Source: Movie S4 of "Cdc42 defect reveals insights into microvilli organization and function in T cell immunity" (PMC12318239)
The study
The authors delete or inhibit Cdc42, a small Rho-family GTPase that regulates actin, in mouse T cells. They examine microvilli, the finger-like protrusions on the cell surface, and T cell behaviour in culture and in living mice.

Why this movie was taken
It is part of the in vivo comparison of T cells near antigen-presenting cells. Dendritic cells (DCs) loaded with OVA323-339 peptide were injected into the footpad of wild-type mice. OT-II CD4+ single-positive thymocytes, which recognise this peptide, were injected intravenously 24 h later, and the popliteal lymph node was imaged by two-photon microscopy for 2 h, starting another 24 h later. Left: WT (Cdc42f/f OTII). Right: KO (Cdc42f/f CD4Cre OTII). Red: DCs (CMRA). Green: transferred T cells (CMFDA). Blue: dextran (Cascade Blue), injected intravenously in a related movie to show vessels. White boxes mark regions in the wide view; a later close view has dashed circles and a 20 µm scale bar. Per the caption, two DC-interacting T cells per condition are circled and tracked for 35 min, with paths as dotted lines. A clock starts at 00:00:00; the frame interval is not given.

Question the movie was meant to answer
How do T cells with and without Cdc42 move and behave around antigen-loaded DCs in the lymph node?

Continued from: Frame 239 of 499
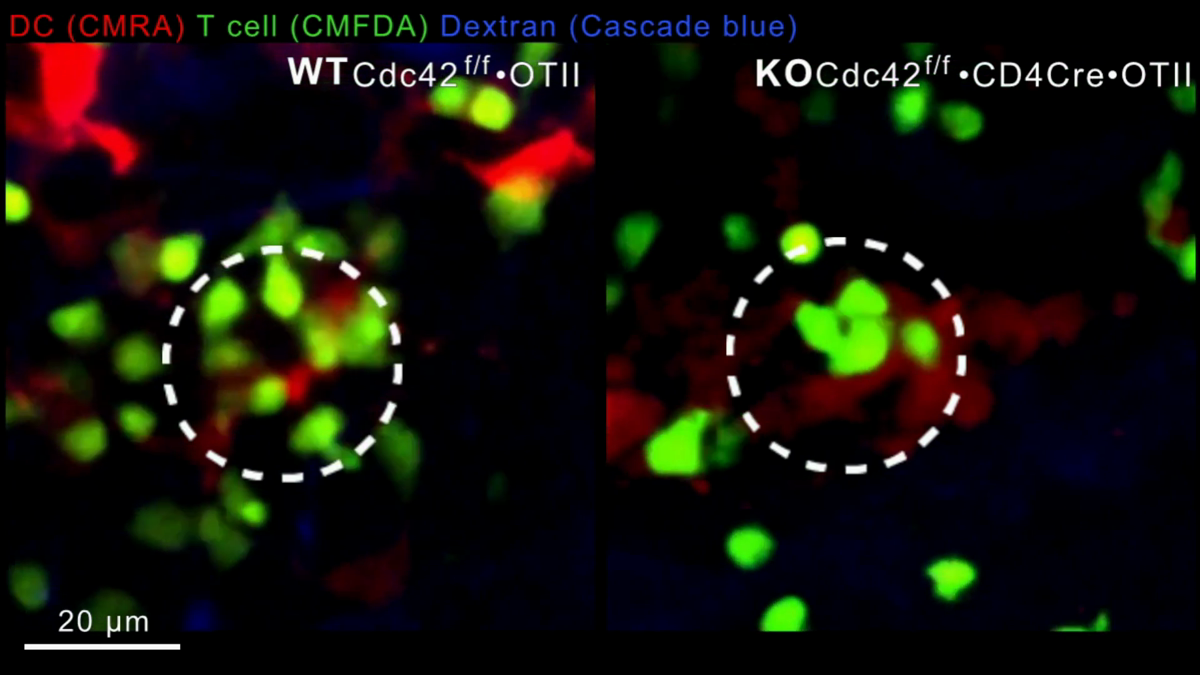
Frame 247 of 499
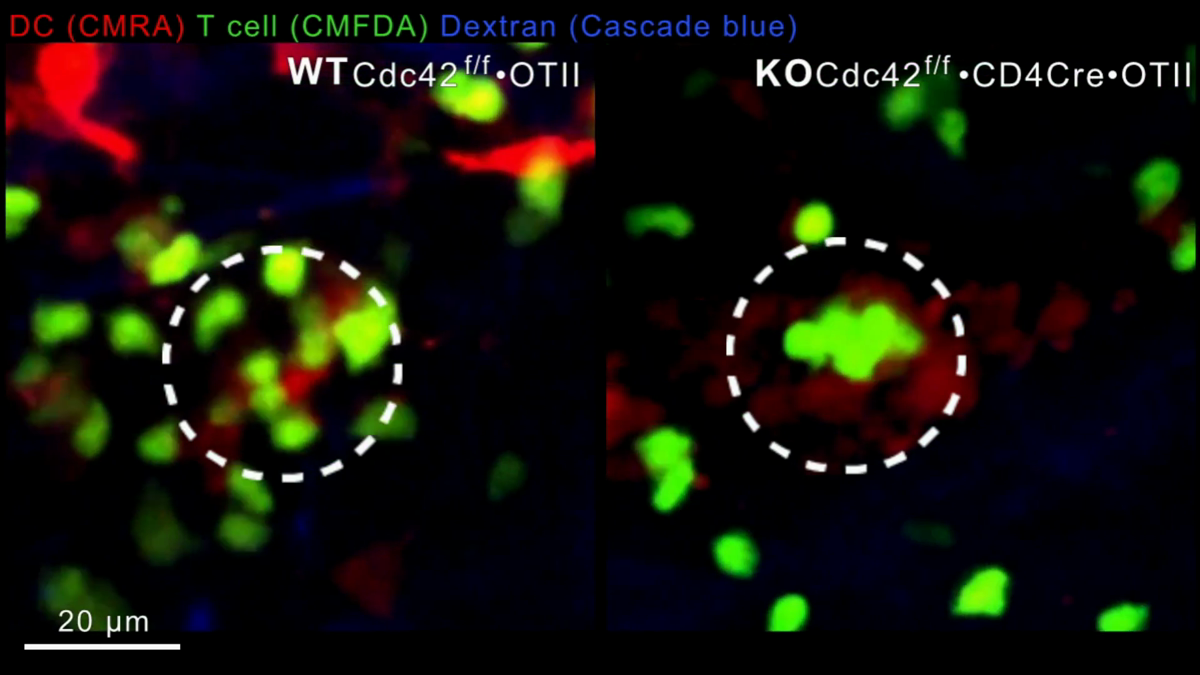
A Cdc42-deficient T cell crawls across the DC and joins the group already gathered there. It starts as dim signal beside a bright T cell outside the circle, where the earlier outward-moving cell had just met its neighbour, so it may be that cell turning back. It enters as two lobes in line, covers roughly 15–20 µm in about 2 min, touches the clump as a narrow strand and is then drawn into its outline. That pace, about 8–9 µm/min, is close to the 10 µm/min or more reported for T cells in lymph nodes (PMC4865483), so fast translocation does not require Cdc42. The lobed shape suggests one cell squeezing through a tight gap, although two small cells in file could look similar. Whether DC cues, guiding stroma or chance steered it is unknown.

Within the clump, the upper lobe narrows and withdraws while the dim neighbour merges with the mass, so the gap closes. The T cells stay on the DC but keep deforming, as active cells in contact would.

WT T cells mostly remain around their DC: the teardrop cell rounds up after a small shift, and another moves inward by part of a cell diameter, so local repositioning continues there too.

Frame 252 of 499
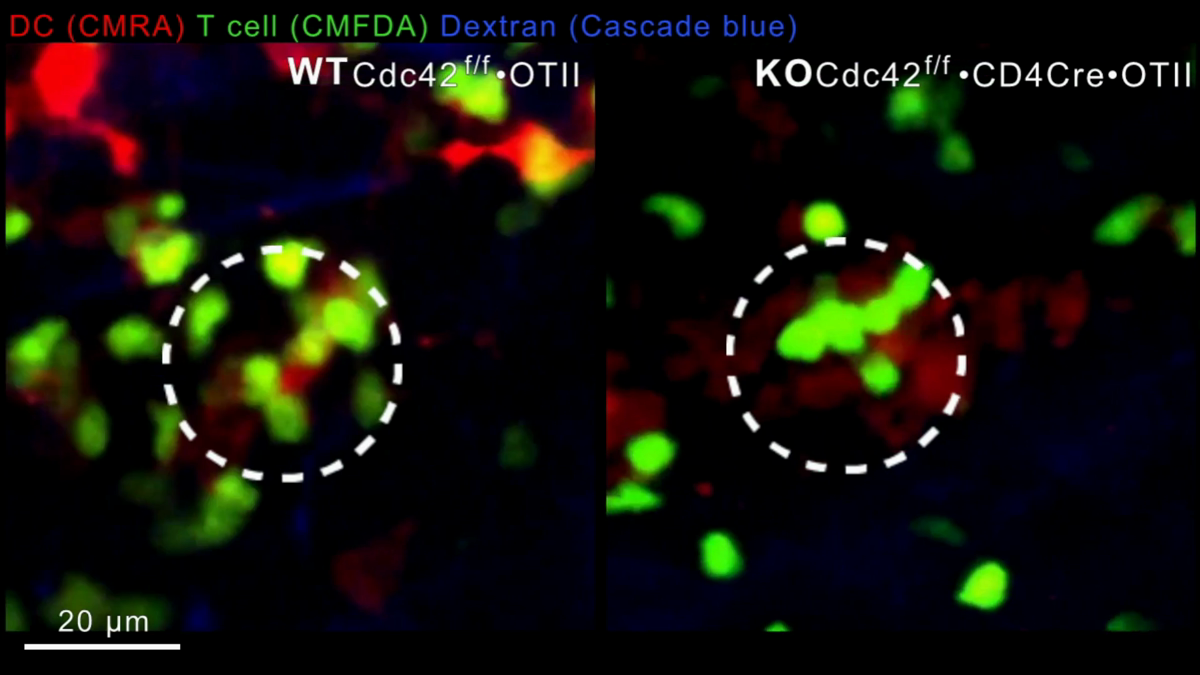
Cdc42-deficient T cells are breaking up their cluster while staying on the DC, so their attachments to one another are looser than their association with it. One side of the compact clump first pushes out an arm roughly 10 µm long toward the DC's edge, which then resolves into two lobes in a chain. Meanwhile a dim lobe emerges below, joined by a narrow neck, then loses the neck and rounds up separately over the DC. Polarised crawling followed by tail retraction, probably through myosin II contraction, would explain this without Cdc42, but the lobe's brightening suggests that it may also be rising from another depth. Whether either is the recent arrival cannot be told.

Away from this DC, two touching KO T cells also part as one flattens and moves off.

WT T cells stay around their DC, with one lengthening and edging inward from the circle's border. At the bright WT DC nearby, T cell and DC signals overlap more as the DC process narrows and shifts, consistent with a closer contact.

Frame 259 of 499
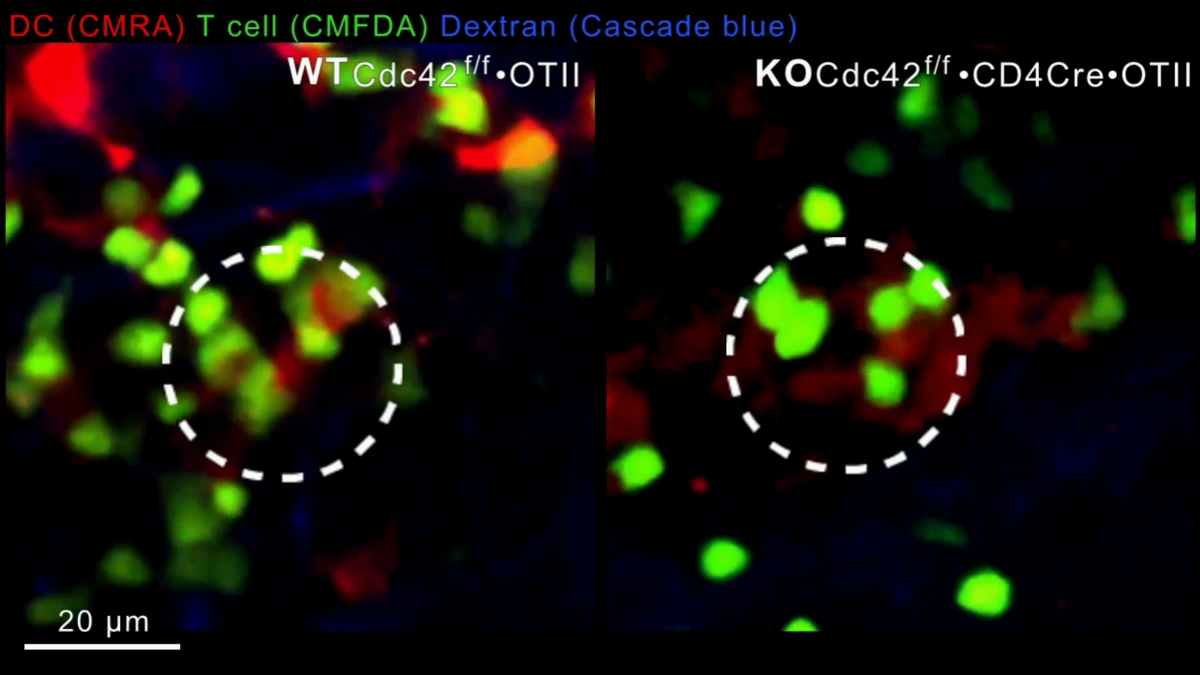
Cdc42-deficient T cells complete the cluster's break-up, spreading to opposite sides of the DC they share instead of leaving it. The arm's outer cell loses touch with its neighbour, then the neighbour rounds up and parts from the clump. The clump meanwhile pushes out a short point on its other side, which grows into a broad lobe and tapers toward the DC's edge. By the end it looks like two cells, one elongated and one oval. Force from a protruding cell, plus contraction at the opposite side, would explain this split. The rounded cell that emerged below hardly moves, so holding and crawling coexist on one DC. Another KO cell crawls about 10 µm to the end of a DC process, possibly starting a contact.

WT T cells also rearrange: those deep in the group line up beside the DC, exposing more DC signal elsewhere, and a dim one moves just outside the circle. The nearby bright WT DC shortens its thin process, probably by retracting it.

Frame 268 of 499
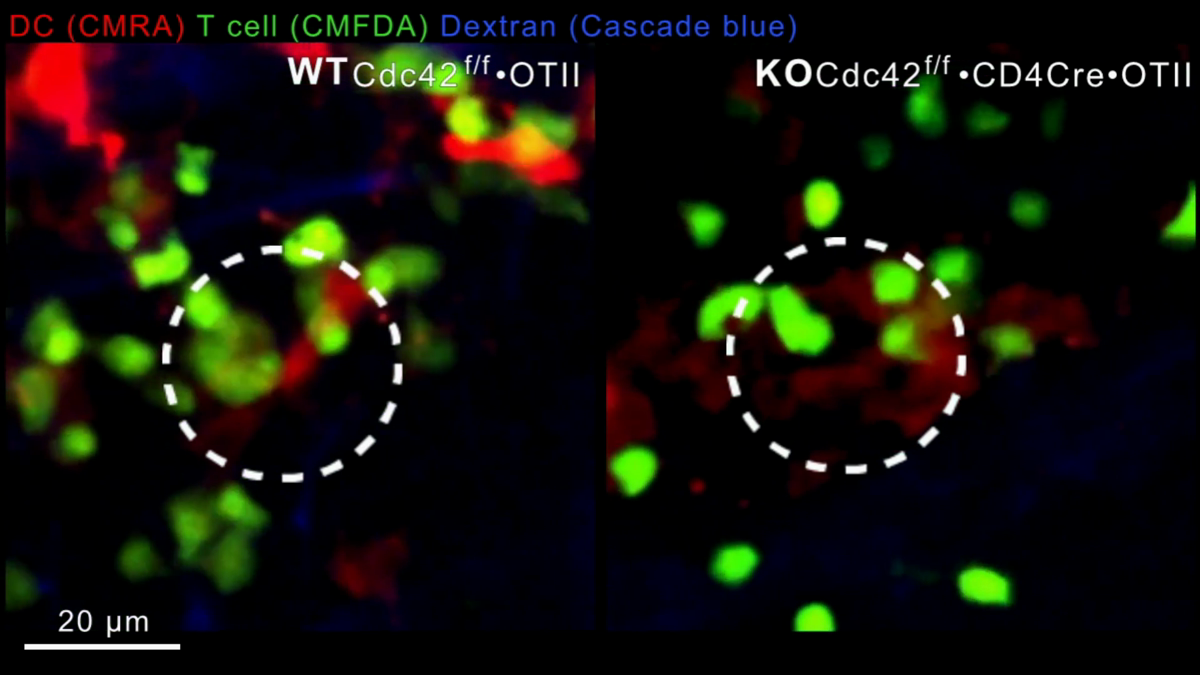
Cdc42-deficient T cells are now moving outward from the shared DC while others crawl over it, so the group loosens further. In the pair split off earlier, the outer cell stretches past the circle, parts from its partner and bends into an arch, as if curling around something unseen. The partner lengthens into a pear shape but stays. On the opposite side, two cells touch briefly, then one moves beyond the circle and dims, probably changing depth. The rounded cell I took as holding now elongates and shifts inward by under a cell diameter, so its pause was temporary. The KO cell at the DC process elongates and crawls about 10–12 µm along it before shortening, consistent with scanning and with polarity preserved without Cdc42.

WT T cells also divide their behaviour: several pack into a rounded group beside the DC, while one appears to slide off it, exposing DC signal. The nearby bright WT DC re-extends its process beneath a T cell, so both partners reshape that contact.

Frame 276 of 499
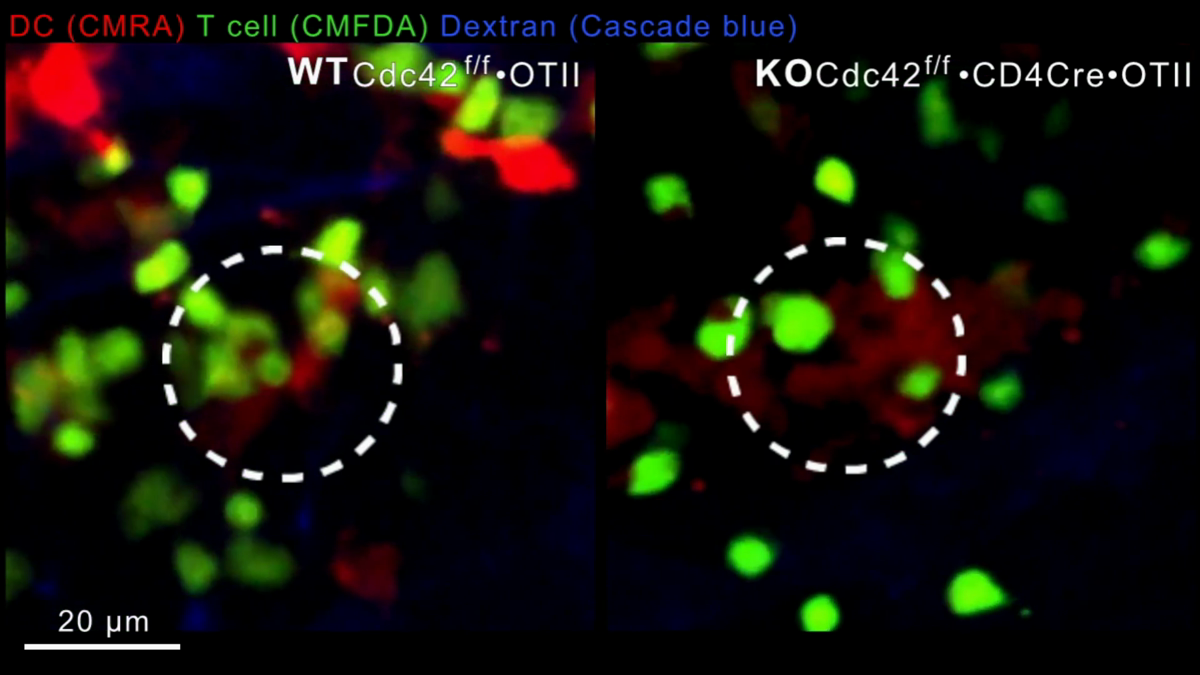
Cdc42-deficient T cells are wrapping around and then releasing small structures at the shared DC's edge, so they can still deform strongly. The arched cell closes into a ring around a small spot of faint DC signal, then opens on one side and draws into a compact body. It may have enclosed a fine DC process, which would explain what I called "something unseen", though two overlapping cells could also form a ring. Its pear-shaped partner becomes lobed, then rounds up almost in place. Across the DC, another T cell stretches into two lobes and contracts at its leading end, about 6–7 µm on, consistent with protrusion followed by tail retraction. The KO cell that crawled along the DC process now moves off it, supporting a brief scanning contact.

WT T cells stay grouped beside their DC, while a separate clump nearby breaks into individual cells and another gathers. At the bright WT DC, T cell overlap shrinks, suggesting that contact there is loosening.

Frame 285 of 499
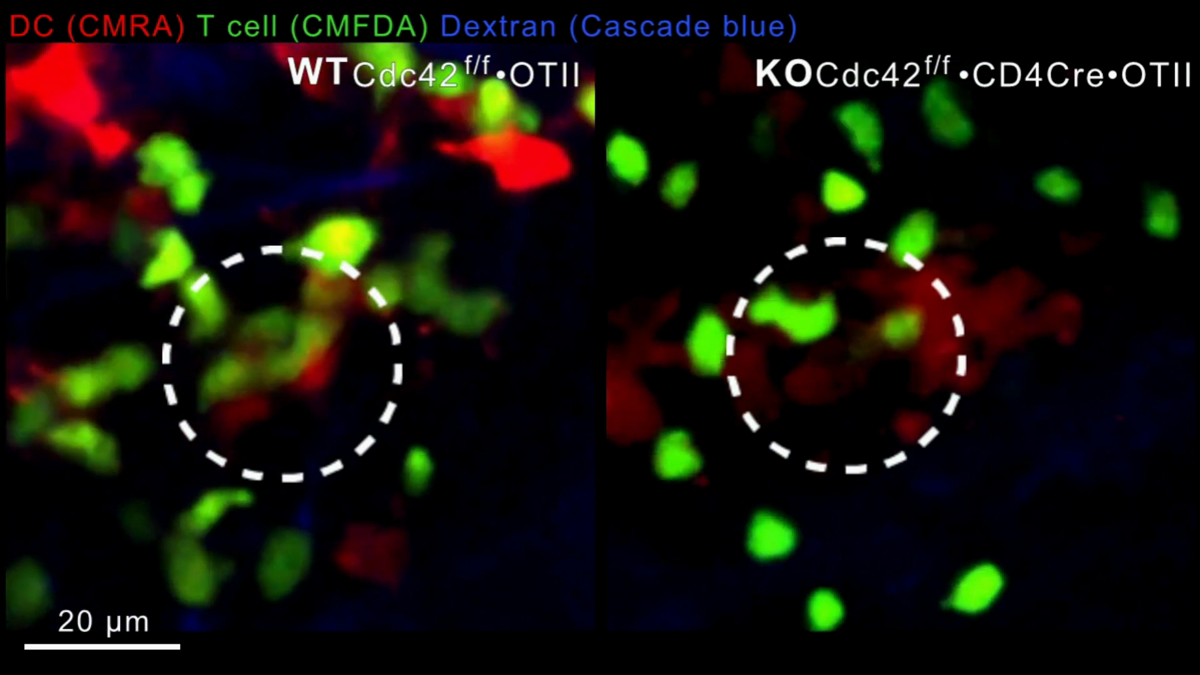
Cdc42-deficient T cells are leaving and renewing contacts with the shared DC, so its set of partners turns over. The rounded cell over the DC pushes out an arm about one cell diameter long, then bends into two lobes while its other end barely moves. This looks like protrusion without release, although a second cell beneath could contribute. Across the DC, a small T cell fades and disappears as a dim one appears beside it, brightens and rounds up. Both are briefly visible together, suggesting exchange through depth, though they could be parts of one cell. Another T cell slides outward by about 5 µm, and beyond the DC one crawls away trailing a thin tail, so polarity with a uropod-like rear probably survives without Cdc42.

WT T cells also switch partners: one stretches from the bright DC, crawls about 7 µm and joins another T cell. The encircled group flattens from a rounded clump into a band along its DC, perhaps increasing shared surface.

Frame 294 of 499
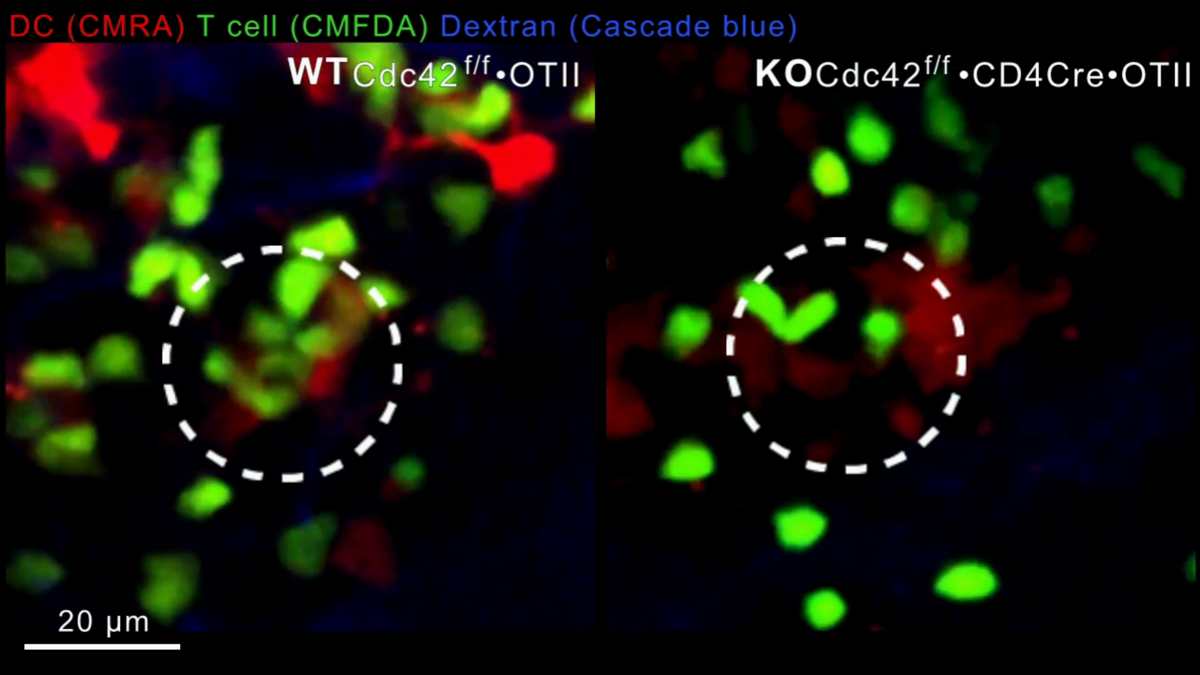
Cdc42-deficient T cells on the shared DC are separating into individuals while staying linked at one end. The bent, two-lobed shape develops a cleft, then resolves into two elongated cells meeting in a V, so the "arm" I read as protrusion without release was more likely a second, overlapping cell. Across the DC, the dim T cell brightens, compacts and grows a short tail while moving only 2–3 µm, probably changing depth as it repolarises. At the DC's edge, one T cell backs off a few micrometres as another brightens beside it, continuing partner turnover. Farther away, a KO cell stretches and crawls out of view trailing a beaded tail, again polarised without Cdc42.

WT T cells loosen too: the band along the DC breaks into several rounded cells, partly around a small gap, so its flattening was brief. At the circle's border a bright mass lengthens inward and splits into two cells, the inner joining the group. A clump nearby also parts into two, while the bright WT DC re-extends a thin process.

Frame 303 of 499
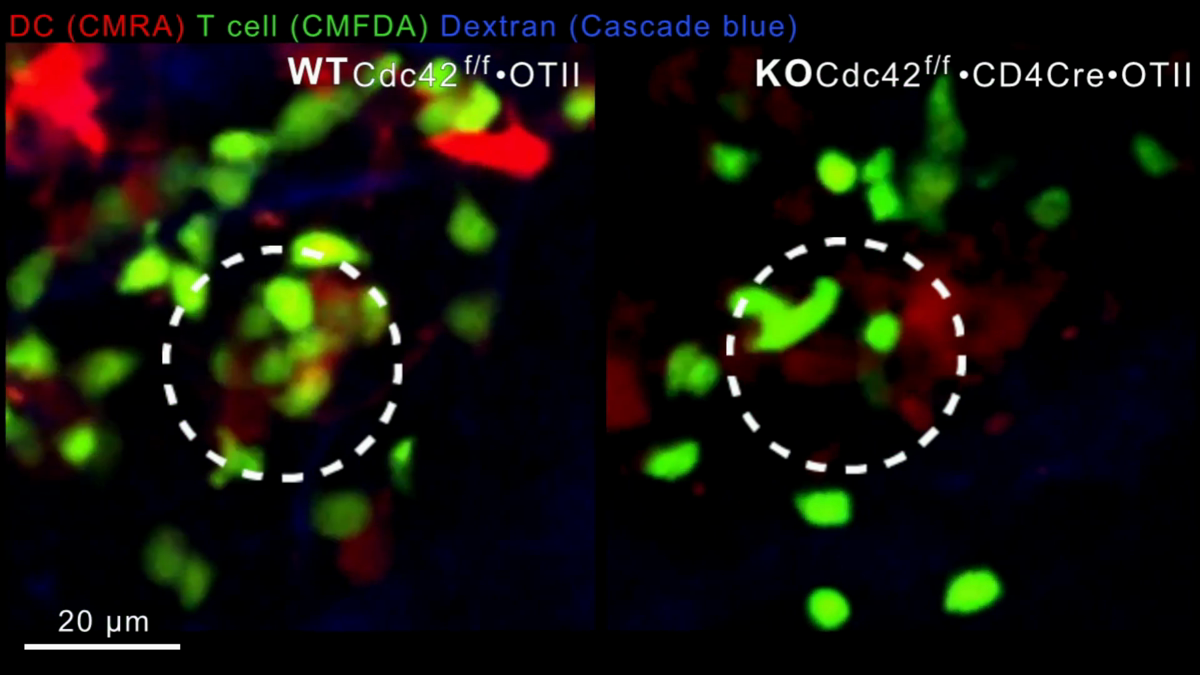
Cdc42-deficient T cells on the shared DC are separating and re-forming contact without leaving it. The two cells of the V part across a clear gap, confirming that they are separate cells. The inner one then elongates, and both end as one curved outline about 15 µm long, from renewed contact or overlap in depth.

Across the DC, a T cell from just outside sends a narrow, bright-tipped strand over the DC's edge for about a minute. The T cell already on the DC stretches toward that strand; within another half minute the strand is gone and the stretched cell rounds up almost where it began, with dim signal beneath it. This could be a probing protrusion that was pulled back, or a small cell slipping through a tight gap into the one on the DC. Either would mean that Cdc42-deficient cells can still extend long, thin processes much larger than microvilli. Beyond the DC, another KO cell advances about 6 µm and becomes waisted, as if squeezing through a gap.

WT T cells instead draw back together: the lower ones first round up individually, then one spreads over the exposed DC signal, so overlap with the DC grows, consistent with renewed contact. Another enters the circle from below. The nearby bright DC pulls in its thin process and thickens, again reshaping its available surface.

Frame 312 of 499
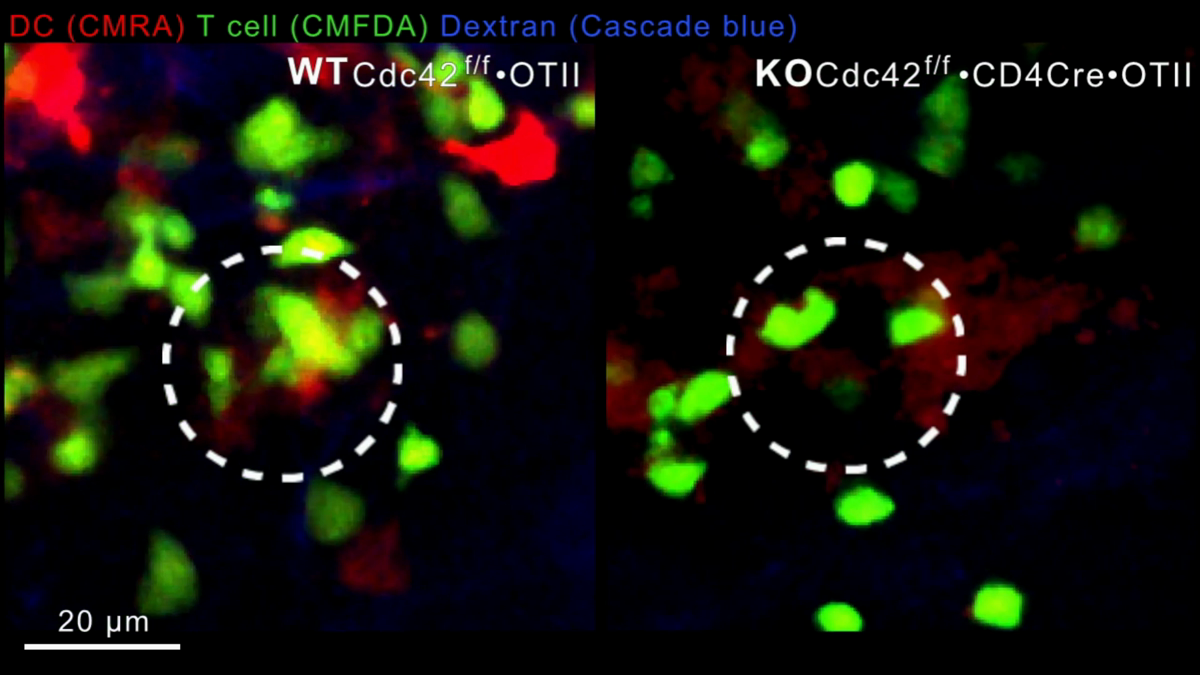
Cdc42-deficient T cells are leaving the shared DC as others move onto it, so its partners keep turning over. From the curved outline, the outer part slides along the DC's edge, stretches outward as a narrow lobe, pulls free and merges with a T cell waiting outside. The renewed contact was therefore brief. That outside mass then elongates, and small beads link it to a neighbour below, perhaps a retracting tail or a third cell. The part left on the DC becomes notched but stays.

Across the DC, a T cell sharpens a tip toward the main DC body and shifts about 4 µm, consistent with protrusion-led crawling. Another squeezes in from above over roughly 10–15 µm, then narrows and dims over the DC, probably by changing depth.

WT T cells instead pack closer: the upper one spreads and arches until the group merges in outline beside the DC. The cell that entered from below crawls alongside, briefly meets the group, then stands apart. The nearby bright DC rounds its body and re-extends a thin process.

